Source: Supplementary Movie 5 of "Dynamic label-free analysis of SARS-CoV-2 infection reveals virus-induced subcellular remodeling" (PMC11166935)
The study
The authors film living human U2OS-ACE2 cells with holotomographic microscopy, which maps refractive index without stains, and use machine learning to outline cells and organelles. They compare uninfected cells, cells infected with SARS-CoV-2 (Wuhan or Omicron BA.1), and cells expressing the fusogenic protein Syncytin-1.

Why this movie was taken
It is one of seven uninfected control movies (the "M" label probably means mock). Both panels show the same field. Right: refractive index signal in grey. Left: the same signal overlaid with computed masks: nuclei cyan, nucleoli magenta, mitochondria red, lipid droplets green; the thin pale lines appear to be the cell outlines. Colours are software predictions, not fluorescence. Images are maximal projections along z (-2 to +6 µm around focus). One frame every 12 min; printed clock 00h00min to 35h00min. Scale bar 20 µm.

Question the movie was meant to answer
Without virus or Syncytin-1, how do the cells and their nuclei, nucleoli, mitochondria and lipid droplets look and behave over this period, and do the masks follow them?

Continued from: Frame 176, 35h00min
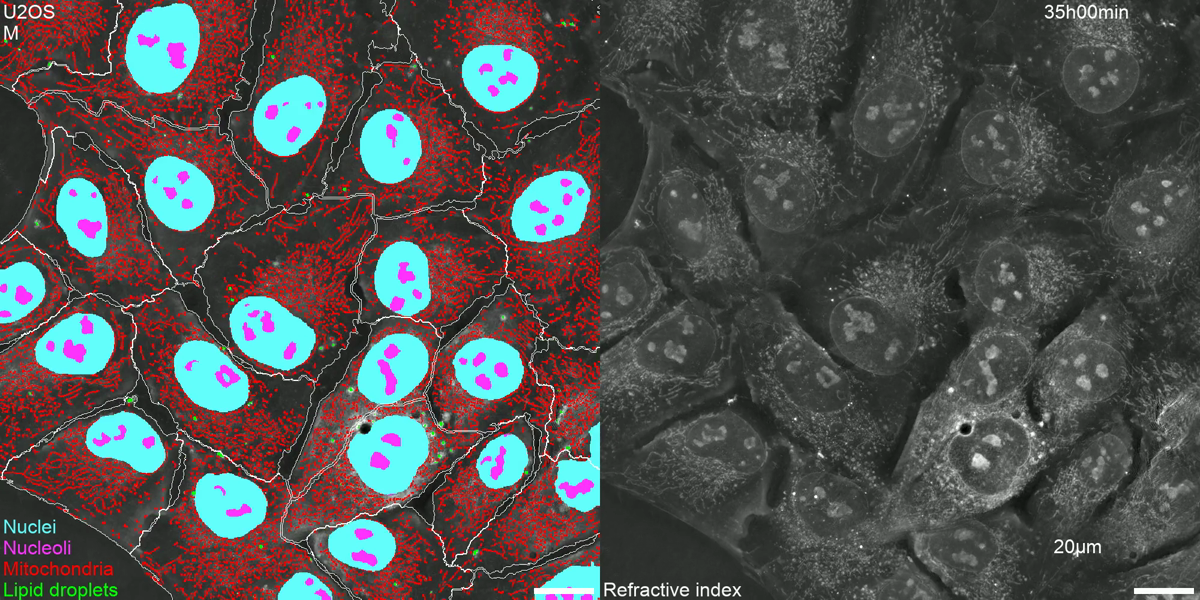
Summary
Uninfected U2OS-ACE2 cells grow and migrate as individuals, linked by changing contacts. The field goes from four masked nuclei at 00h00 to about 22 at 35h00, through division plus some immigration. Interphase cells spread, with mitochondria around the nucleus and fanning toward free edges. Mitotic cells lose nucleoli, contract, leave retraction fibres, divide and respread, with nucleoli returning within about an hour. Divisions cluster at 05h12–06h00, 09h00–09h36, 12h12–13h00, 17h12–19h48, 23h00–23h48, 25h12–29h48 and 32h48–33h36. Segregating chromatin is visible at 09h24, 12h36, 23h36, 25h36, 28h36 and 33h00, usually 24–36 min after nucleoli were last seen. In other cells, Cdk1 and cortical actomyosin drive rounding, and falling Cdk1 activity permits respreading; neither is measured here. Daughter nuclei enlarge, probably by nuclear import and chromatin decondensation. Between divisions, cells polarise away from one another (13h12–16h12), trade territory and open or close slits. A near-continuous sheet forms by 35h00. All nuclei jump between 12h48 and 13h00, and another uninfected field breaks at the same step, so recording almost certainly paused there; timings across it are too short.

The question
The movie answers most of this clearly, for one field. Without virus or Syncytin-1, cells keep one oval nucleus with several nucleoli, threadlike mitochondria and sparse lipid droplets (00h00, 13h12, 24h48, 35h00). Crowded nuclei stay separated by outlines or slits, and no fusion is seen. A nuclear pair that overlaps at the lower edge (28h48–31h12) traces back to the division at 28h12 and later separates across a slit (34h00). Masks follow interphase nuclei and mitochondria well, but nucleoli less consistently. They fail in mitosis, leaving the cleaving pair unlabelled (28h12), calling chromosomes nucleoli (28h36) and retraction fibres mitochondria (25h12). Lipid-mask accuracy is only partly answered: some granules could be lysosomes, with no independent marker.

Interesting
Low-index vacuoles come and go without virus. They surround nuclei at 19h00–24h48, mostly shrink in some cells, and occur in a cell that later divides (32h48). I am confident they are reversible but less sure they are macropinosomes. Fluid-phase dextran, Rab5/LAMP1 markers and macropinocytosis inhibitors would test this.

Sister cells divide close together. Two daughters of the 05h24 division reach two bodies at 19h00 and 19h24, and two born at 09h24 do so at 23h24 and 23h36. Two looser pairs follow: 25h36 and 28h12, then 28h36 and 29h48. The pair born at about 06h00 is not seen to divide: one leaves at about 29h24, the other remains at 35h00. Elsewhere, sister cycle lengths are also similar, perhaps through inherited regulators (PMC7018508). Apparent cycles of 14–19 h exclude the pause. Confidence is moderate, with five pairs and sisters sharing surroundings; lineage tracking with FUCCI and raw timestamps would test it.

Two cells align their chromosomes while still elongated (18h48, 28h24) and divide along their length, unlike spherical neighbours. Retained adhesion may replace full rounding and align the spindle; in other cells, maintained adhesions and retraction fibres have been proposed to orient it (PMC7521479). The shape is clear at this sampling, the mechanism a guess. Paxillin and tubulin imaging on micropatterns, with faster sampling, would test it.

